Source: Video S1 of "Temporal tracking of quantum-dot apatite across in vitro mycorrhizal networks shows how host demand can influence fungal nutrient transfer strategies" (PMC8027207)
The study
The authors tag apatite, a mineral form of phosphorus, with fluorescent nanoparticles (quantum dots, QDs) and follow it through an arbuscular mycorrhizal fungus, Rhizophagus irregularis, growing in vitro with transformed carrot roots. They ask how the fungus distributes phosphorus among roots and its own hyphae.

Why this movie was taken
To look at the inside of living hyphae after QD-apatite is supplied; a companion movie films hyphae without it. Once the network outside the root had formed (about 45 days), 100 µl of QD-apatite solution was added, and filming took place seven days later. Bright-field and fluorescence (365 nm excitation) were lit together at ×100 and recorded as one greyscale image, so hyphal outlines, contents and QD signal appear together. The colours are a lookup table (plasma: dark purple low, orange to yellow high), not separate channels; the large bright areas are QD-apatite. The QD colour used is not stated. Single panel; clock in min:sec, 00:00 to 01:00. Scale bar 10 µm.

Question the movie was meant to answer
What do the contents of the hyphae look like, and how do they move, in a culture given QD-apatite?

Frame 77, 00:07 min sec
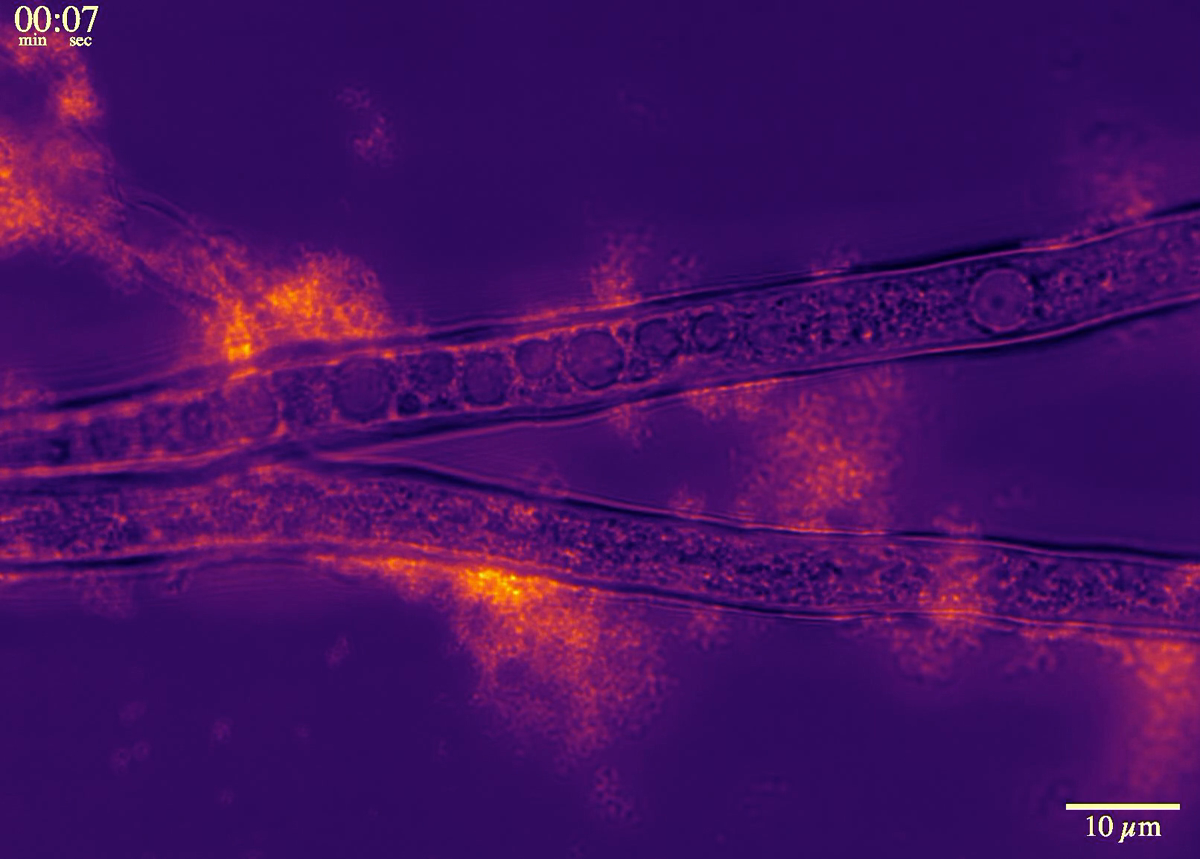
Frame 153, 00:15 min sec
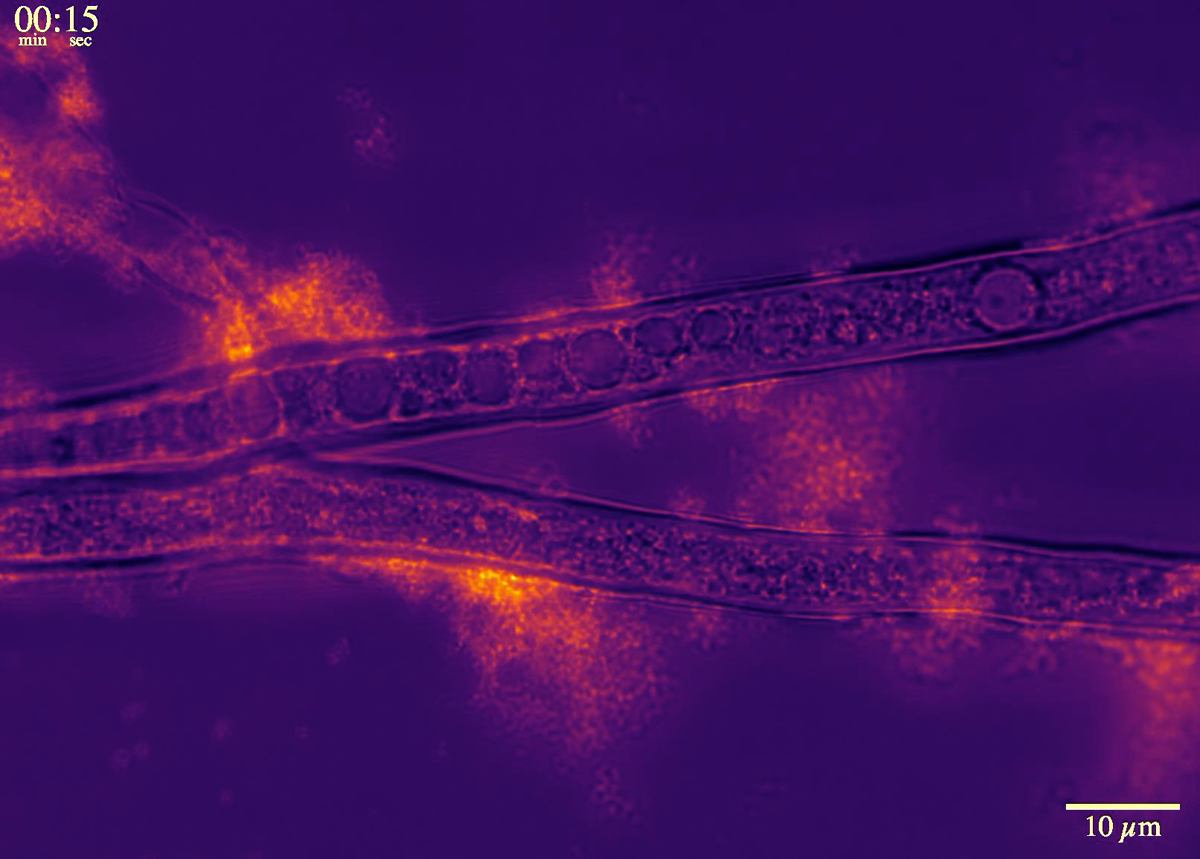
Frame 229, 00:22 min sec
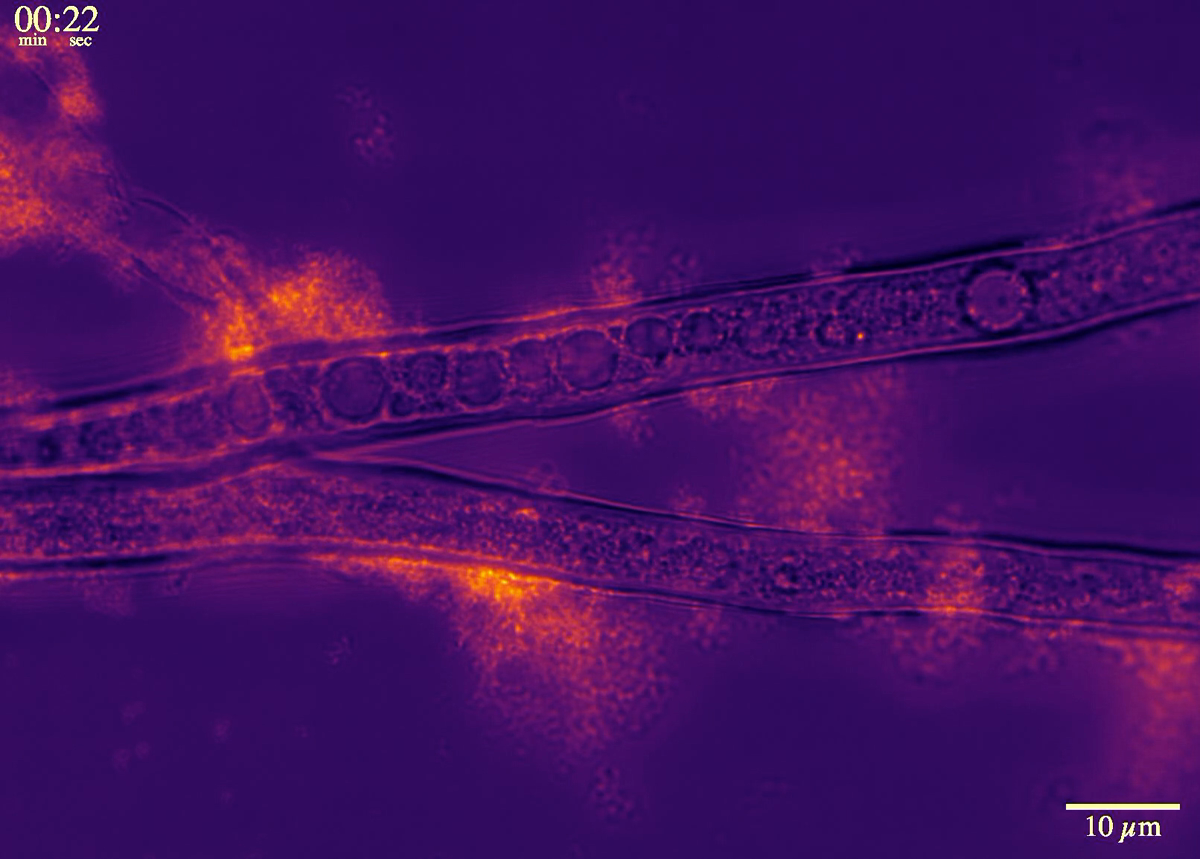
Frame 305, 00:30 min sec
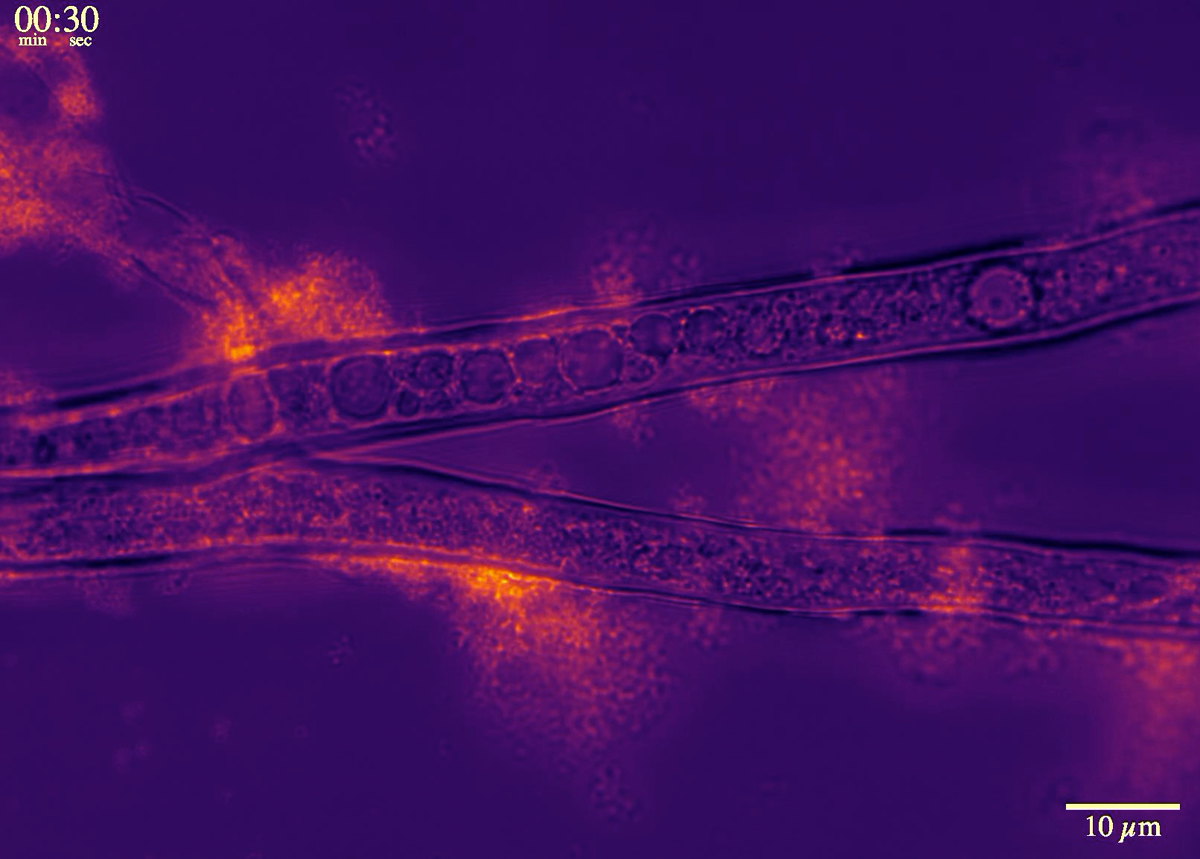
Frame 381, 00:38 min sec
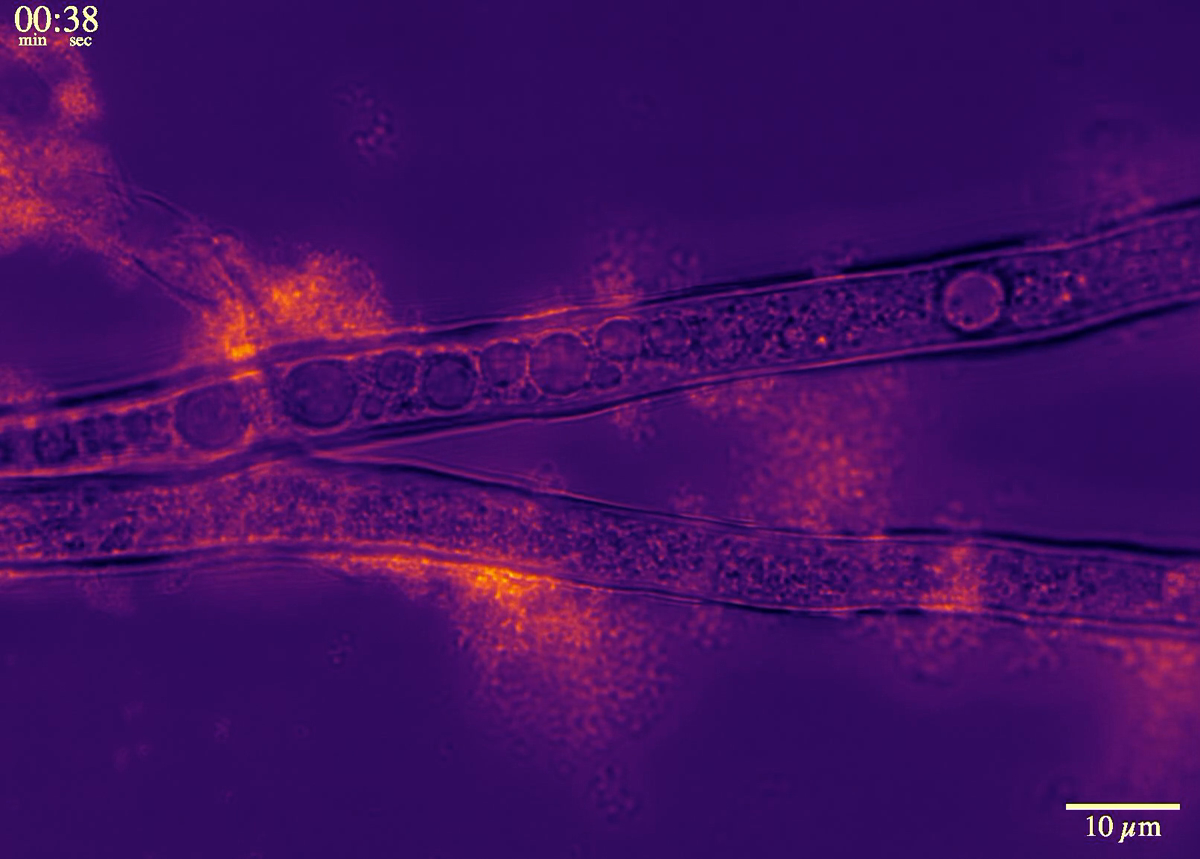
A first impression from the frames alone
Each long stall or recoil of the vacuole column coincides with a large body lying at the band, as if the site gates the flow. Seen: the column enters the fork by about 7 s, then rocks with little net travel until about 30 s, while one body sits as a narrow oval in the band position. Once that body clears the band and rounds up (about 32-38 s), the row gains several micrometres. The next large body reaches the band at about 41-43 s and the column halts and recoils. On the return, the first body meets the band from the other side and the column slows, with a small spring-back near 58 s. Inference: a local constriction, rather than only fading pressure elsewhere, may set the stroke of the column, and soft vacuoles may store and release elastic strain there. The notes treat the stalls mainly as changes in pressure; this reading ties them to one place. One minute gives only about three encounters, so coincidence is possible.

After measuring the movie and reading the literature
Vacuole column rocks; no gate shown at fork
In one minute of film a row of large vacuoles in one mycorrhizal fungal thread advances, stalls and springs back as a unit, but only one long stall happens with a vacuole lying across the bright band by the fork while the biggest halt and recoil happens with the band clear, so control of the flow at that place is not shown.

One hypha of the mycorrhizal fungus is packed with large round bodies, probably vacuoles, that shuttle past a fork beside quantum-dot clumps. The first reader saw that the column stalls and recoils when a large body lies at a bright band by the fork, and suggested that the band gates the flow.

The test this idea needs most, many passages of bodies through the band and hyphae with vacuoles but no band, cannot be made: there is one hypha, one minute and two passages, and the only other movie has no vacuole column.

One measurement came out in favour of the gate. Net travel over five seconds is about half as large while a body overlaps the band (0.171 against 0.316 um/s, p=0.021; 0.09-0.12 with stricter overlap), and at most 1 of 28 other places of the same width along the column does as well. The column also slows once the first body is in the band. But this rests on a single phase, 10-31 s. Without it the difference is small or reversed.

The rest goes against the claim that each long stall or recoil coincides with a body there. The largest halt and recoil, at 41-44 s, happens with the band clear and a body on either side. The first body enters the band at a mean 0.62 um/s and leaves at 0.54, so 2 of 2 passages are fast. Instantaneous speed does not differ with occupancy (p=0.35), although an imposed halving is detected (p=0.016). Read loosely, as a body near the band, the claim cannot fail: some body is within 1 um in nearly every frame, stalled or fast.

What is seen is a real stop-and-recoil motion: 6 of 6 segments on both sides of the band move almost in step (correlation 0.90-0.97), with under a pixel of drift apart from one small jump. What is untested is the cause. A drive from outside the field fits, but an incompressible column with a gate would also move in step. Stored strain is not supported, since the first body is longest just before the recoil, though glow blurs its edges. Specks approach the band during the stall, but none was followed through it, so a seal is not excluded. The tube also narrows just beyond the fork, where the first body's front stands during the halt, a single event.

The source already says that vacuoles clog the flow; the nearest paper opened reports bulk reversals within seconds without quantum dots. I conclude that gating at the band is not supported, with about one chance in six left for it.

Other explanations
1. Gate at the band: about 0.17. FOR: one long stall (10-31 s) with body 1 across the band and shortened, net-travel result above. AGAINST: 2 of 2 fast passages; the biggest halt with the band clear; no consistent effect once the one event is removed. No wall narrowing shown, but lumen width at the band is poorly measured under the glow. Needed but impossible here: many passages, and hyphae with vacuoles but no band.
2. The taper left of the fork limits the stroke: about 0.12. Inner width falls from about 5.5 to about 4 um near s=140-180 px, and body 1's front is at about s=160 at the 41-44 s halt. 1 of 1 halt there; does not explain 10-31 s.
3. Elastic strain in vacuoles drives the recoil: about 0.05. Body 1 is longest, not most compressed, just before the 44 s recoil; outlines are uncertain. The 58 s step back is too small to test.
4. Drift or focus artefact as cause of the motion: about 0.01; drift is under 1 px outside one jump, against about 85 px of travel.

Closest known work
Nearest for behaviour: PMC6584331 (passages opened): R. irregularis hyphae without QD show bulk contents reversing on the order of seconds and simultaneous bidirectional transport. Same: stop-and-reverse bulk motion. Differs: no vacuole column described in those passages, faster particles (18.8 +/- 11.8 um/s).
PMC8027207 (source, passages opened): same movie, clogging by vacuoles, not localised or timed.
PMC11882455 (passages opened): bidirectional flows in about 1,600 AM videos; no vacuole gate in passages read.
PMC10964749 (passages opened): reversible cytoplasmic retraction with septa; other process and time scale.
PMC2694278 (opened): Woronin-body plugging at septa in Neurospora; other structure and fungal group.
Left as new: only the measured trace of one vacuole column; the gate is not established.

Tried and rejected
First LUT inversion gave no output, replaced. Streak-velocity scan was dominated by column motion, so no speck speed is claimed. Specks crossing the band: withdrawn from my first draft; in three lanes specks move rightward up to or into the band at about 8-12 s and move past column bodies upstream, but I could not follow one out of the other side, so sealing at the band is not excluded. Lower-wall detection failed right of s=300 at many positions and at the band. Segment 650-800 slips near 45 s in tracking. Body edges were hand-read and then jittered. 'Within 0.5 um' split: 0.26 vs 0.52 um/s, p=0.06, only 5% of frames far. Literature searches for vacuole clogging or gating found no direct match.

